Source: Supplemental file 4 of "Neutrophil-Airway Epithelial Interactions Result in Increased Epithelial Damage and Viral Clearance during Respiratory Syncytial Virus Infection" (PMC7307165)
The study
The authors grow primary human nasal epithelial cells from healthy adult donors at an air-liquid interface until they are ciliated, infect them with GFP-tagged respiratory syncytial virus (RSV A2) or mock infect them for 24 or 72 h, then add human blood neutrophils to the apical side for 1 or 4 h. They examine the epithelium, its cilia, the virus and the neutrophils.

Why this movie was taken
It is one of eight representative slow-motion videos of ciliary beating, covering RSV infection and neutrophil exposure. The file carries no label, so which condition it shows (mock or RSV, 24 or 72 h, with or without neutrophils) is unsure. It is a single greyscale transmitted-light view with no fluorescent marker. The methods describe filming with a 20x objective at 198 frames per second, at 37°C; the file has 12 frames, and their real spacing is not stated. No scale bar or clock is visible in the frames supplied.

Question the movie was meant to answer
Is there ciliary movement in this field, where is it, and what does it look like?

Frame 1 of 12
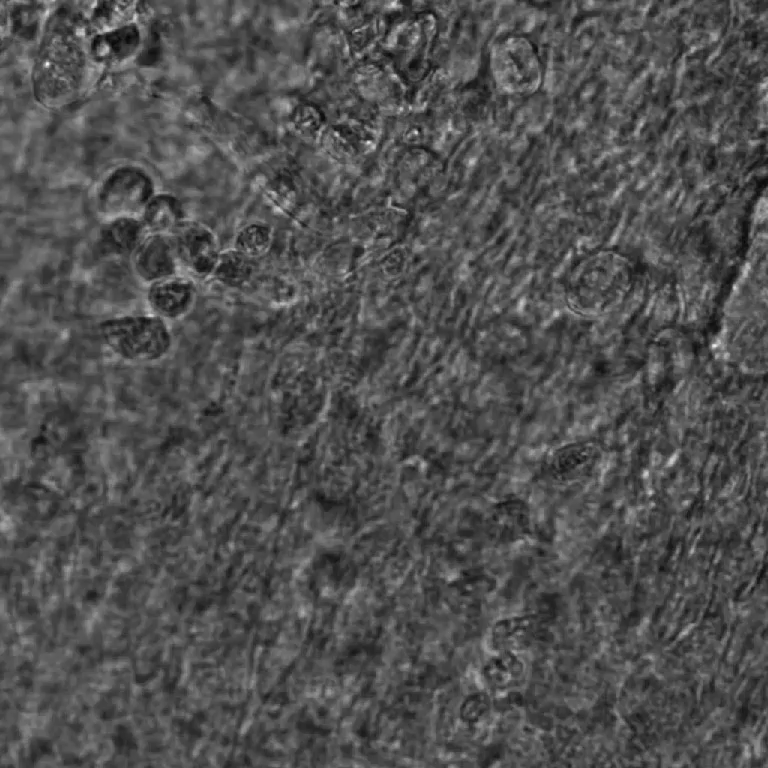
The field shows a nasal airway epithelium, probably seen face-on, in which ciliated cells normally clear the airway alongside mucus-secreting and basal cells. Each mature ciliated cell carries a couple of hundred motile cilia, and dynein motors burn ATP to slide their microtubule doublets and bend them. In healthy human airway at 37°C, cilia typically beat around 10 times a second, and neighbours coordinate to move mucus and trapped virus. RSV infects mainly ciliated cells and can cost them their cilia, while recruited neutrophils may clear virus or add damage through proteases and oxidants. The experiment asks whether beating survives these insults.

At this instant the epithelial surface has a fine, streaked texture, with streaks running roughly parallel over much of the tissue. That could be cilia lying in a common direction, but a still cannot separate them from mucus strands or texture beneath the cells; only movement will. Rounded cells of unequal size sit singly and in a cluster at or above the surface. Some could be added neutrophils, but the larger ones are more likely detached epithelial cells; without a marker, neither identity nor infection is settled. The dark, irregular boundary at one side may be a fold or break in the sheet or its mucus.

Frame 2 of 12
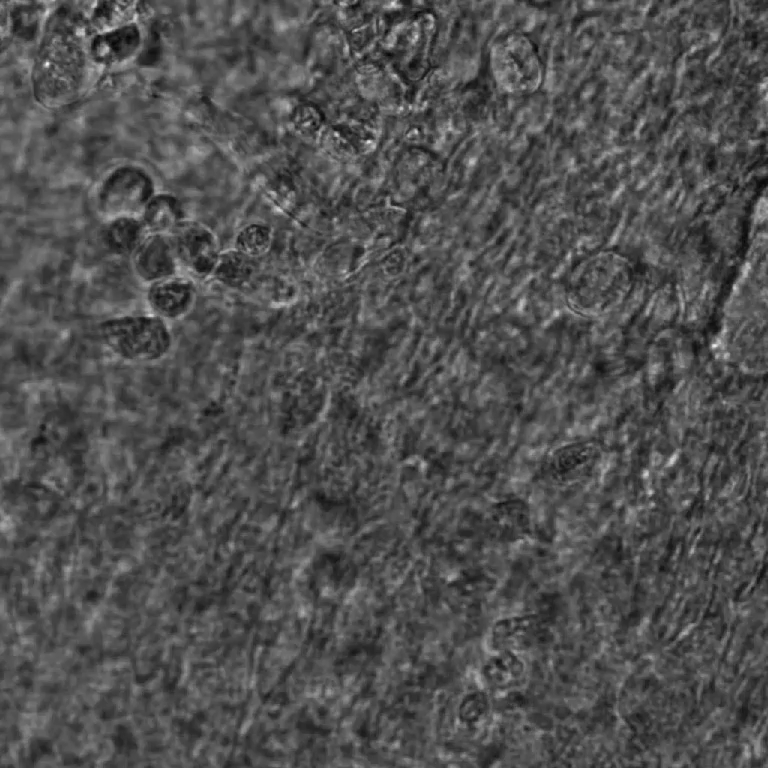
Part of the epithelium is already moving, in patches. Fine surface texture changes in a broad band running past the granular cell and the strands beside the cluster, and in a strip around the large round cell, while the sheet on the cluster's far side from the dark boundary hardly changes. The oval cell near the top edge shifts slightly as a whole, by under 1% of its length. Cilia pushing on the surface and on a cell lying over them could do this. A coarser first frame adds some flicker, but that should touch the whole sheet, and the still areas change about five times less.

The long streaks and the cluster hold their places, so the streaks are probably mucus or texture below the moving layer, and nothing is being carried along. One step cannot show a beat: moved texture has to come back. The real spacing of the frames is unknown, so I would not yet put a time on this step.

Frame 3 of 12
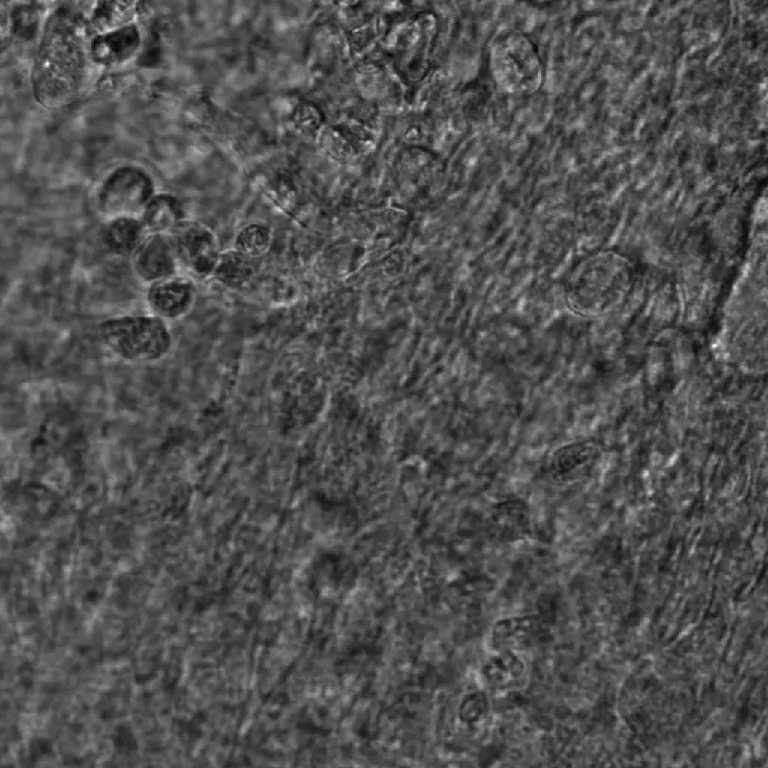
The same patches of epithelium move again, and one of them now shows something like a stroke. In the band between the granular cell and the strands, a bright blob just above the bright angled edge of the strands draws out into a narrow, slightly curved streak. A tuft of cilia bending into a new tilt would change light scattering this way, within a space no larger than one cell's apex.

Nearby bodies are nudged rather than carried. The granular cell and the tiny bright body beside it both shift slightly to the same side, and the oval cell moves part of the way back from its last displacement. Neighbours moving together suggests that they are pushed by a shared surface flow or by the cilia under them.

The cluster, the long streaks and the dark spot below the large round cell stay as they were. Motion confined to some patches is what a sheet with ciliated and non-ciliated areas would give, but it has not yet repeated.

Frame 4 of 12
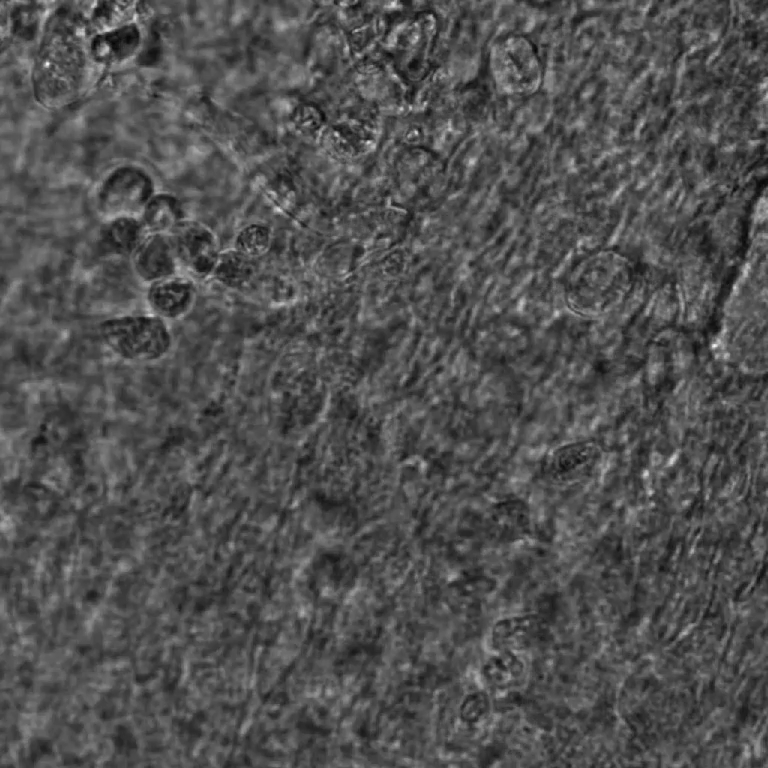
The moving patches return for the first time to an earlier arrangement. In the band past the strands and in the strip around the large round cell, the surface now matches frame 1 better than it matches either frame in between. The curved streak above the strands has collapsed back to a compact blob, and the oval cell is back close to its starting position. Going out and coming back to the same place is what cilia do in a power and recovery stroke, whereas jostling granules or drifting particles would wander.

The granular cell's interior also changes, but its border moves with it, so at least part of this is the cell rocking rather than granules rearranging inside it. The cluster and the long streaks remain still, and so does the dark spot below the large round cell.

One return could be chance. If this is one beat, the next frames should repeat the same sequence.

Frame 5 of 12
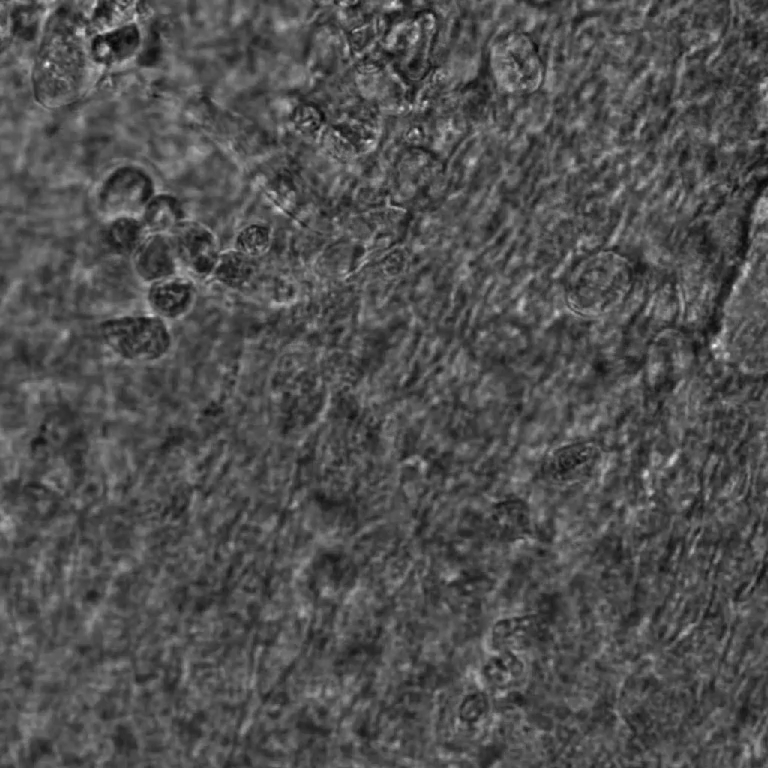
The moving patches now repeat frame 2, just as they repeated frame 1 a step ago, so the surface appears to be replaying a cycle three frames long. The oval cell swings again toward the edge of the field, as in frame 2 but further, by a little over 1% of its length, with its rim and interior moving together. The granular cell swings the same way, which accounts for some of its redrawn grain without granule motion. The surface just outside the oval cell hardly shifts, so the image as a whole is not shaking.

A return in the same order favours cilia. Cyclic pushing from below or beside would rock a resting cell about one position, while Brownian jostling has no fixed sequence.

If a cycle takes three frames, consecutive frames at 198 per second would mean about 66 beats a second, far above the 13-15 Hz measured in comparable RSV-infected nasal cultures (PMC7406857). The frames are therefore probably spaced more widely than 5 ms.

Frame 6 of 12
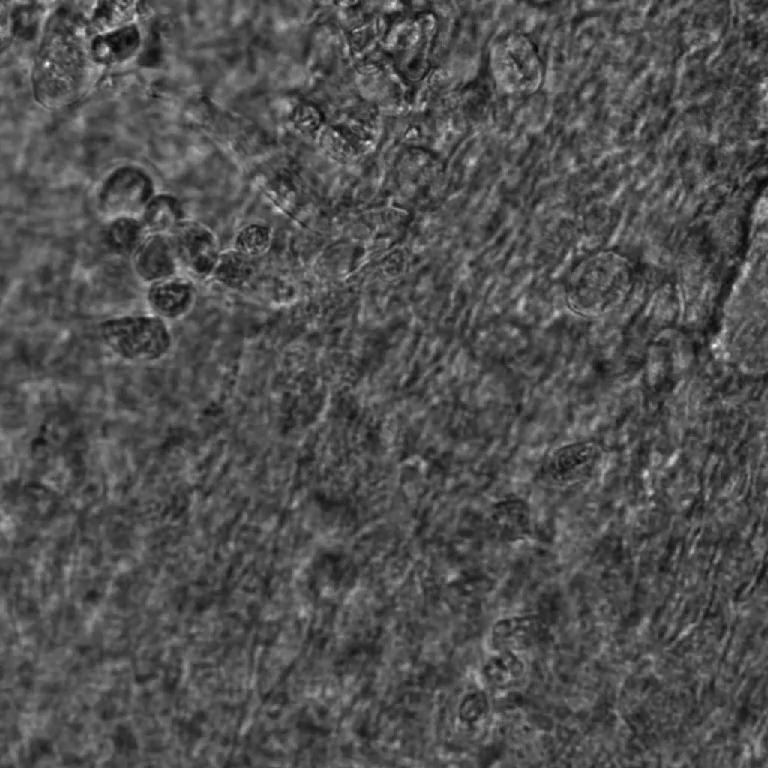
The ciliary cycle continues: the moving patches now match frame 3. The narrow curved streak reappears above the strands in the same place and with the same slant, and the granular cell and the tiny bright body beside it again shift together to the side they took in frame 3. All three phases of the sequence have now been seen twice, which makes repeated ciliary strokes the best reading. Only the tuft-like streak may show cilia themselves; elsewhere the cilia are too fine to see singly, and I infer them from what they move.

The tiny body's changed shape goes with this small sideways push, so thermal tumbling is not needed to explain it.

The cluster and the long streaks between moving patches hold still. The epithelium is beating locally, without visibly transporting the rounded cells, which may be stuck to the surface or held in mucus.

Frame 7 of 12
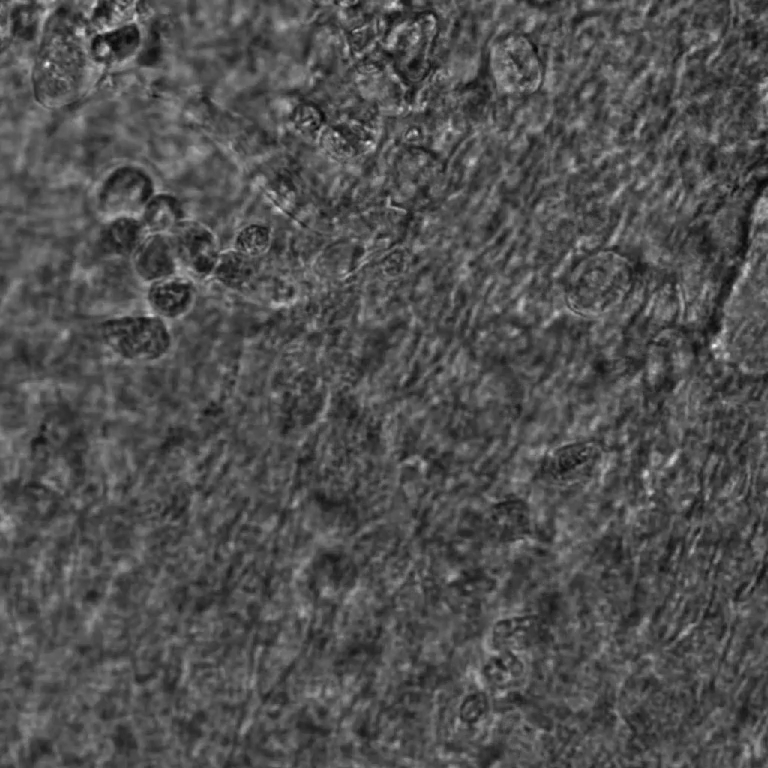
The ciliated patches have now come round twice: the surface matches frame 4, which itself matched frame 1. The streak above the strands is again a compact blob, and the tiny bright body has swung back from the granular cell's side. Still parts of the sheet show no such three-frame return, so compression or focus flicker does not explain it.

This puts a rough scale on time. If these cilia beat at 10-15 Hz, as airway cilia commonly do near body temperature, three frames last about 70-100 ms and each step about 20-35 ms. That is an estimate from the biology, since the file does not state its spacing, and three samples per cycle could also disguise a faster beat.

The granular cell's changing grain goes at least partly with rocking of the whole cell in this rhythm. Granules may still move inside it, but the movie does not require that.

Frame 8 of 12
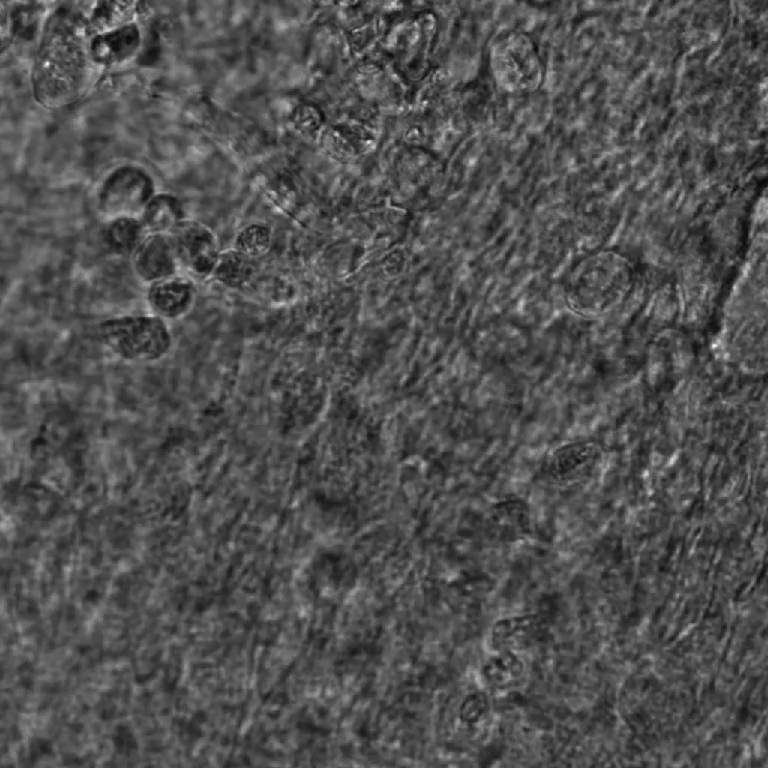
The ciliated patches reach the frame 2 and frame 5 phase for the third time. The oval cell makes its largest swing so far toward the edge of the field, about 1.5% of its length from where it began, and its rim travels with its interior. The granular cell and the tiny bright body shift again to the side away from the cluster, so three separate bodies share one rhythm. Shared timing suggests that cilia across this region beat at nearly the same frequency, perhaps coupled through the fluid or mucus they push.

The long streaks and most of the cluster do not take part. Cells in the cluster move less than a fifth as far as the oval cell, so they probably sit over non-ciliated or inactive epithelium, or are held firmly. Their stillness says little about whether they are living neutrophils, whose crawling would hardly show in so short a clip.

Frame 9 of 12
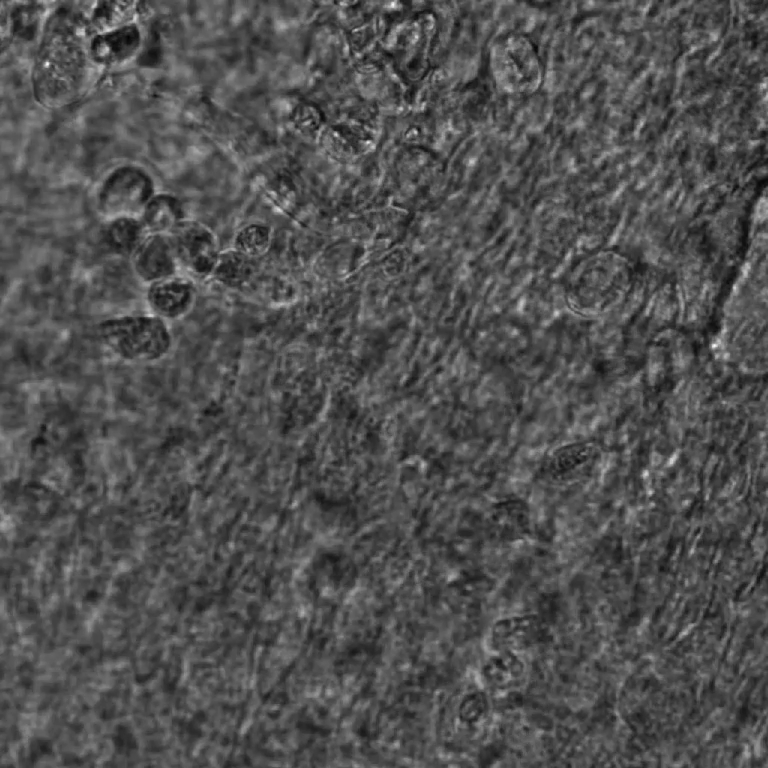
The tuft-like streak above the strands returns for the third time, in the place and slant it had in frames 3 and 6, and the band around it again matches frame 6 best of all earlier frames. A structure that draws out, shortens and draws out again on schedule is the closest this movie comes to showing a ciliary stroke directly. It could also be a shred of mucus flicked by cilia beneath it; either way the drive is cyclic.

The oval cell has swung back from its extreme, and the granular cell and tiny bright body have moved with the same timing as before. The small granular cell at the end of the cluster nearest the strands also nudges toward the cluster, so the beating area probably reaches that end, while the smooth cells behind it stay still.

The long streaks keep their places across the sheet. They are therefore unlikely to be the beating cilia themselves, and more likely mucus strands or deeper texture.

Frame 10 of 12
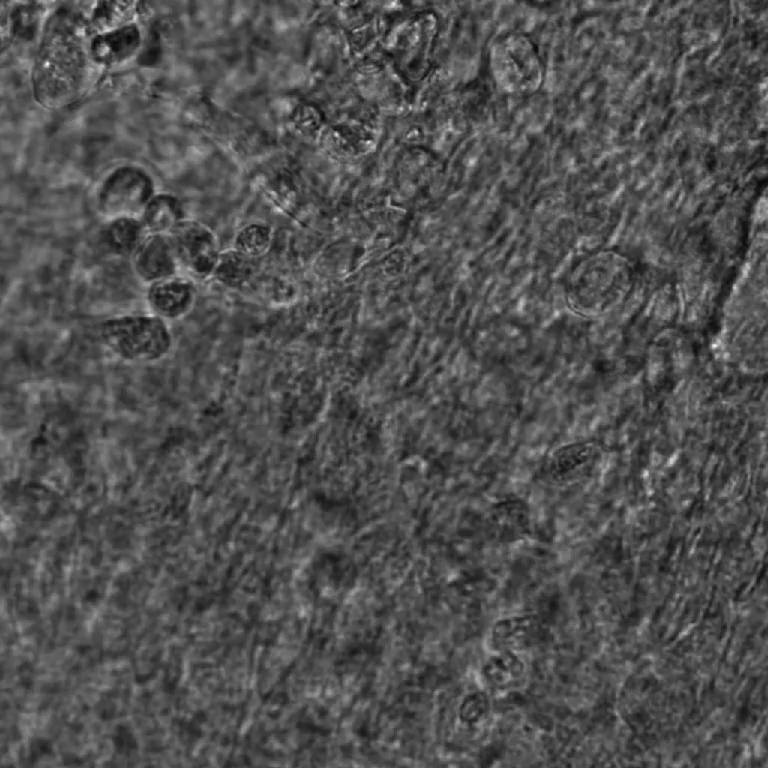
The ciliated patches complete a third cycle, matching frame 7 better than any other earlier frame. The streak above the strands has shortened to a blob again. The repeat is a little less exact in the oval cell, which sits partway through its swing rather than fully back. A beat that is not exactly three frames long, or small variation between beats, would produce this slip.

The dark spot just below the large round cell does not beat. Its darkness and position have hardly changed, although fine texture in the surface around it keeps shifting. It is probably a fixed structure, such as a cell edge, a pit or a bit of debris, with moving surface beside it.

Still no rounded cell has been carried along after about three beats. Cilia can beat without visible transport when mucus is tethered, when little fluid covers the surface, or when the cells seen are attached.

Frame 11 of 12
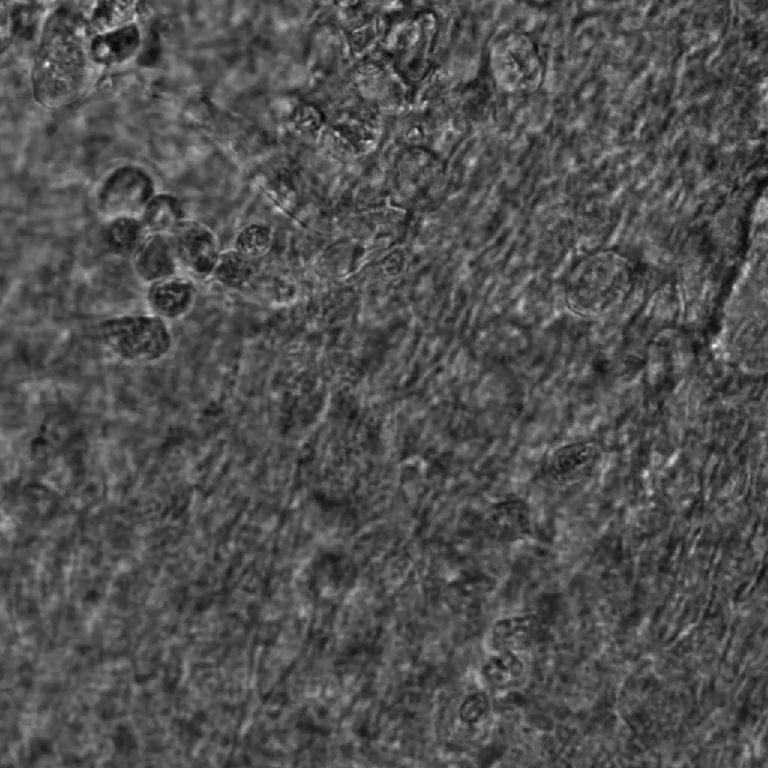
The ciliated patches return for the fourth time to the phase of frames 2, 5 and 8. The oval cell swings fully toward the edge of the field again, almost as far as in frame 8, and the granular cell and tiny bright body shift with it to the side away from the cluster. The size of the swing is kept over several cycles, so within this short clip these cilia show no sign of tiring or stopping.

The second, fainter dark patch beside the spot below the large round cell was already there in earlier frames. Its upper edge merely looks sharper now, so it is not a new tuft. The rim of the large round cell does not follow the three-frame rhythm, although the strip of epithelium beside it does. That cell may be attached too firmly, or lie too far above the cilia, to be rocked.

The cluster and long streaks stay in place, so beating remains patchy and without visible transport.

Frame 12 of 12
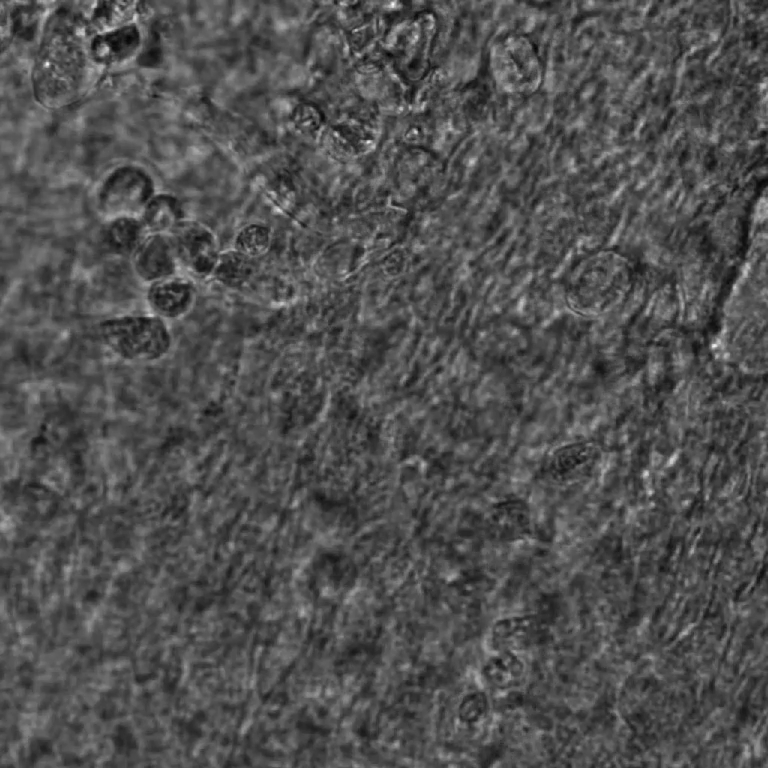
The epithelium ends the clip still beating in its active patches: the surface matches frame 9 best, one cycle earlier, and the oval cell, granular cell and tiny bright body are again in the positions they took then. The curved streak above the strands reappears only weakly, so that tuft may be slipping out of step with the frame timing, or its stroke may vary from beat to beat.

The dark spot below the large round cell is still dark and compact.

Across the clip the active patches have gone through nearly four cycles, which would take about 0.25-0.35 s if they beat at 10-15 Hz. Ciliary activity has therefore survived in part of this field. The cluster and the quieter side of the sheet stay still, which could mean few cilia, arrested cilia, or cilia out of focus, and the clip cannot link that stillness to RSV or neutrophils.

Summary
Ciliated cells of the nasal epithelium clear mucus by beating together, as dynein bends each cilium's microtubules. RSV infects mainly these cells, and neutrophils may clear virus or add damage. In this clip part of the epithelium beats throughout. Surface texture in the active patches returns to the same arrangement every three frames: frame 4 matches 1, frame 5 matches 2, and so on to frame 12, which matches 9. A tuft-like streak above the strands beside the cluster draws out in frames 3, 6 and 9, and weakly in 12. The oval cell near the top edge rocks by 1-1.5% of its length, with extremes in frames 2, 5, 8 and 11, and the granular cell and tiny bright body rock with the same period. The long streaks and most of the cluster stay still, and no rounded cell is carried along. At 198 frames per second this cycle would be about 66 Hz, which is implausible for these cilia, so the file has probably been thinned; at 10-15 Hz it would span about 0.25-0.35 s.

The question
Yes, there is movement best explained by beating cilia, but it is patchy. It fills roughly a fifth of the field: a broad band from the top edge past the granular cell and the strands beside the cluster, a strip around the large round cell, and an extension from that strip toward the small rounded cells near the lower edge. It looks like small, rhythmic shimmer and rocking rather than a sweeping wave. Compare frames 2, 5, 8 and 11 with 3, 6, 9 and 12. Still areas lack this repeat, so compression or shaking does not explain it. The dark spot below the large round cell is not a beating tuft. Most cilia are not seen singly, so beating is inferred from what moves. The true frequency and wave direction cannot be read with about three samples per cycle and unknown spacing; a faster beat could be disguised. No transport is visible, and the experimental condition remains unknown.

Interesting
1. The still side of the sheet adjoins actively beating patches. It could lack cilia, carry arrested cilia, or lie out of focus, and many cultures are patchily ciliated without any insult. That the activity is patchy is clear; why is not. Acetylated tubulin staining and the RSV GFP signal over the same field, with a focus stack, would separate these.

2. The oval and granular cells rock with the surface while most of the cluster does not. They may rest on beating cilia, or be shed ciliated cells, whereas the cluster may sit on quiet epithelium or be held in mucus. The rocking is fairly certain, its cause less so. Labelling with CD66b and EpCAM, and filming before and after a gentle wash, would help.

3. Most active areas repeat every three frames, but a patch below the strands repeats better at four, perhaps a slower beat. Three companion clips of the same study repeat mostly at four or five frames. If all clips were thinned alike, this field beats faster than those; in a related model, neutrophil migration left fewer areas beating even when the mean frequency recovered (PMC7406857). Confidence is low, and the original recordings with their frame times would settle it.

